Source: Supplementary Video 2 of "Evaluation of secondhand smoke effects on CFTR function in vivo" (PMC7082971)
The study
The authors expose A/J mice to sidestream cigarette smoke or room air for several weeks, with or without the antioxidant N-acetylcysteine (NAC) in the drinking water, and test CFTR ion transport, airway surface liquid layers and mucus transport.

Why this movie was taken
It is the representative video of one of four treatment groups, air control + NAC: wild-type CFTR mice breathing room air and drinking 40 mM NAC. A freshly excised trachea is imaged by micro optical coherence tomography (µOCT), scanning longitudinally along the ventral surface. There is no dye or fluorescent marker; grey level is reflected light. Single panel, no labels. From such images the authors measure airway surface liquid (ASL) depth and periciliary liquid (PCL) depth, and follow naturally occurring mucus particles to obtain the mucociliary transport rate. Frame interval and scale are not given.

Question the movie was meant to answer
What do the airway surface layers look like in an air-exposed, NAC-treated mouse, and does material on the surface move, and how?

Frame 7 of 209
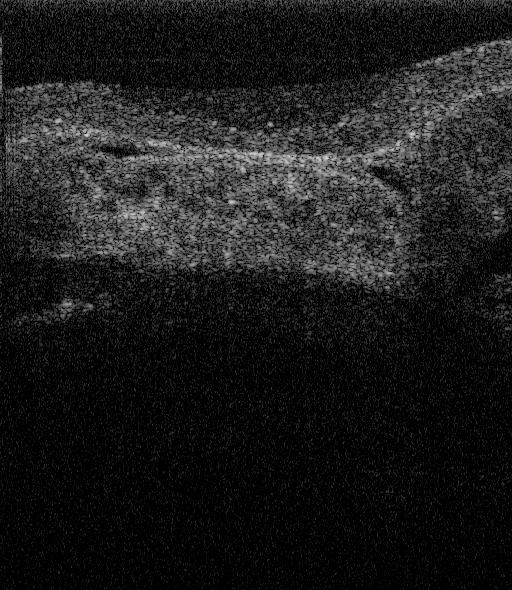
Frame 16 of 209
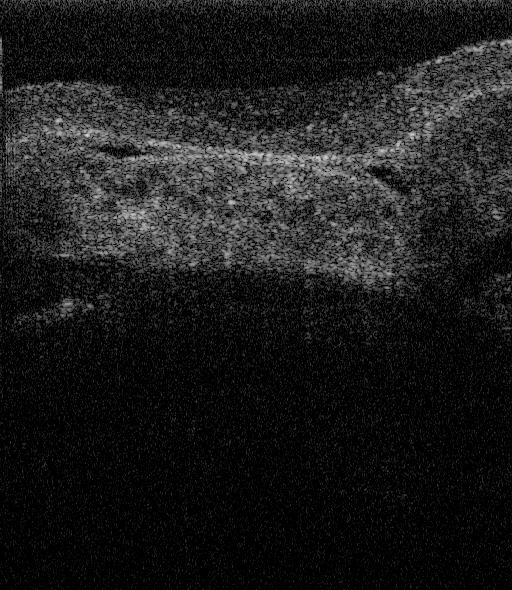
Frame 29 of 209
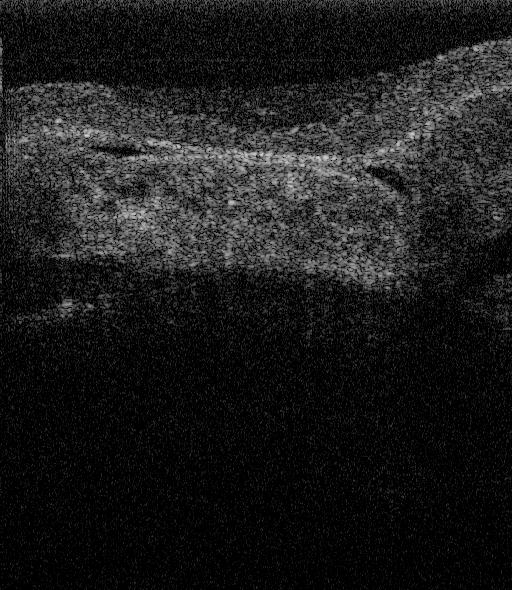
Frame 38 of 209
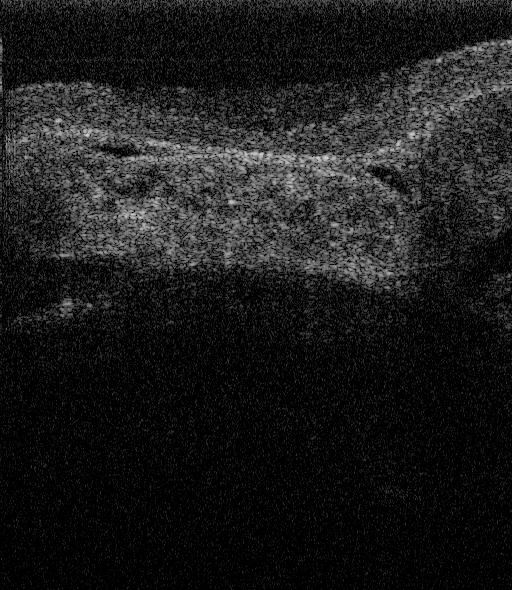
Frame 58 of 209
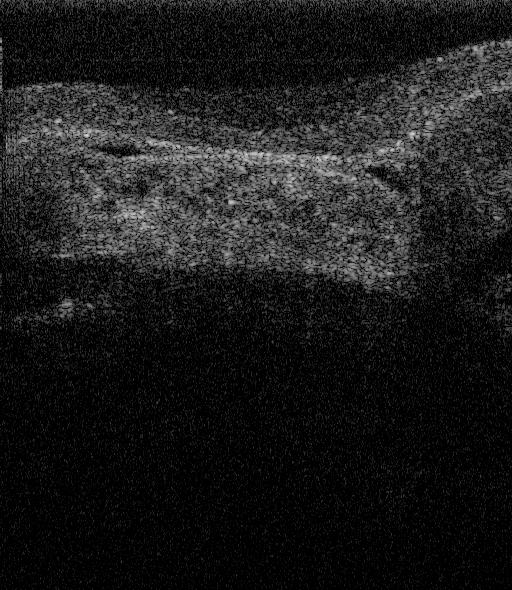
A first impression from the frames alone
Mucus flecks move in opposite directions at two heights in the same liquid. Seen: at mid-depth, flecks drift toward the steeper slope through most of the movie. The clearest is the bright fleck of frames 149-173, which advances at nearly constant speed. The frame-by-frame notes follow fainter flecks just above the cells moving toward the gentler rise (about frames 85-106 and 155-190). One fleck near the gentler slope moved that way, rose and turned back (about 112-170). Fixed deep tissue rules out stage drift. Established: in the usual two-layer picture, cilia carry the overlying mucus in one direction toward the larynx. Inference: a confined pool recirculates, so a transport rate read from conspicuous mid-depth particles could have the wrong sign or size for clearance at the cell surface. Cilia and convection both remain possible drivers.

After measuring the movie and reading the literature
Airway liquid moves both ways at different heights
In two of four films of excised mouse windpipes, liquid near the cells moves one way while liquid higher up, where flecks are easiest to see, moves the other way; what drives this was not tested.

What decides the cause cannot be done on these files: no movie stops the cilia, controls evaporation or marks the larynx end. What follows is a flow pattern, with an inferred driver.

The trachea here holds a pool of liquid in a dip of its lining. The first reader saw flecks moving right at mid-depth and left just above the cells. The mid-depth part is beyond doubt: 124 of 126 tracked windows run right, none appear in shuffled frames, and the tissue is still. The near-cell part is probably right but weaker. Within 7 px of the cells 24 of 25 windows run left, 16 of 18 after removing slow brightness changes, and two flecks can be seen moving left. Against it, motionless tissue gives almost as many hits per area (6.9 against 8.1 per 1000 px), and hits within the cell band run mostly right, 17 to 6. The case therefore rests on the one-sided sign, which is opposite to the tissue's own bias, and on the visible flecks. The fleck said to rise and turn back was not secured.

The room-air movie shows the same thing far more clearly. In its deeper liquid the upper layer runs right (559 of 569 directed windows, rows 100-219), and the layer next to the cells runs left (155 of 159, rows 300-349), faster toward the cells. The smoke movie shows clockwise arcs whose bottoms do not close in the data, and a gap where motion is right above and left below; I count it as partial. Smoke plus NAC runs one way, fastest at the air surface, with no secure reversal. So counterflow is seen in 2 of 4 movies, one per group, which says nothing about treatment.

The likeliest cause is cilia dragging the lowest liquid, with return flow above; the speed at the wall in the room-air movie is the main support. Surface-driven flow remains a serious rival, since one movie looks like that.

The paper reports unsigned transport rates from native particles and streak angles, without a height in the passages read (Fig. 8; Fig. 9). Its arrowed example lies well above the cells. In the room-air movie a large aggregate near row 137 moves right, against the layer next to the cells. Which particles the authors measured is unknown, so this is a risk to such rates, not a shown error.

Return flow over a driven floor is expected physics and is modelled for cultures. What is left as new is the height-resolved sign change in mouse trachea, not found in nine searches.

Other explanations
(a) Surface-driven flow (evaporation, surface tension, drainage) with return near the wall, 25%. For: SHS+NAC falls from -1.2 at the free surface to about zero at the cells, with weak opposite sign there (R:L 8:6 and 10:8). Against: Air is fastest at the wall; the main movie peaks below the surface.
(b) Buoyant convection, 8%. For: deep liquid, SHS arcs with incomplete bottoms and a leftward gap. Against: Air wall speed.
(c) Speckle or ciliary flicker mimicking the near-cell part, 7% overall, higher for any single window below 5 px. For: equal hit density in static tissue, fixed flickering sites at the border. Against: one-sided sign opposite to the tissue bias, two visible flecks, and in Air leftward motion reaching some 80-90 px above the cells.
(d) Stage drift: excluded.
(e) Slice through a three-dimensional flow: the loop need not close in the plane; opposite signs remain. Not testable.

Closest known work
Nearest: PMC4975472 (passages read), simulated mucus in a closed culture over a rotating floor, predicting vertical secondary vortices. Same: a driven floor in a confined volume gives return flow. Differs: model, circular culture. 
PMC5678121 (passages read): OCT particle tracking of cilia-driven flow in Xenopus and excised mouse trachea; same tissue and cross-section; added beads; no opposite layers in the passages returned.
PMC3553101 (passages read): founding uOCT method; native inclusions tracked, movie legend describes one-way mucus; no depth reversal found.
PMC12779159 (passages read): simulated patchy cilia, swirls mainly in the horizontal plane, reversed flow for some metachronal phases. PMC7616087 (passages read): vortices at single ciliated-cell bundles. PMC5510807 and PMC9529266: no passage on return flow. PMC5799192, PMC7200650: search openings only.
Left as new: a height-resolved sign change measured in native uOCT movies of mouse trachea.

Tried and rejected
First surface curve had spikes near x 200 and 365; replaced. Ensemble correlation too weak near the cells. First track searches lacked a stationary-path test; with it, and with detrending, static tissue still gave 151-174 hits, and the density comparison shows that near-cell hit number is not evidence. Three full SHS vortices: withdrawn after the quadrant test; the 77:7, 95:4, 86:4 totals of a check came from tops and sides, with centres chosen by eye. Air null: 3 hits in a quarter of the windows against 998 in all. Drift rejected. No conversion to um/s: scale and frame interval are not given.

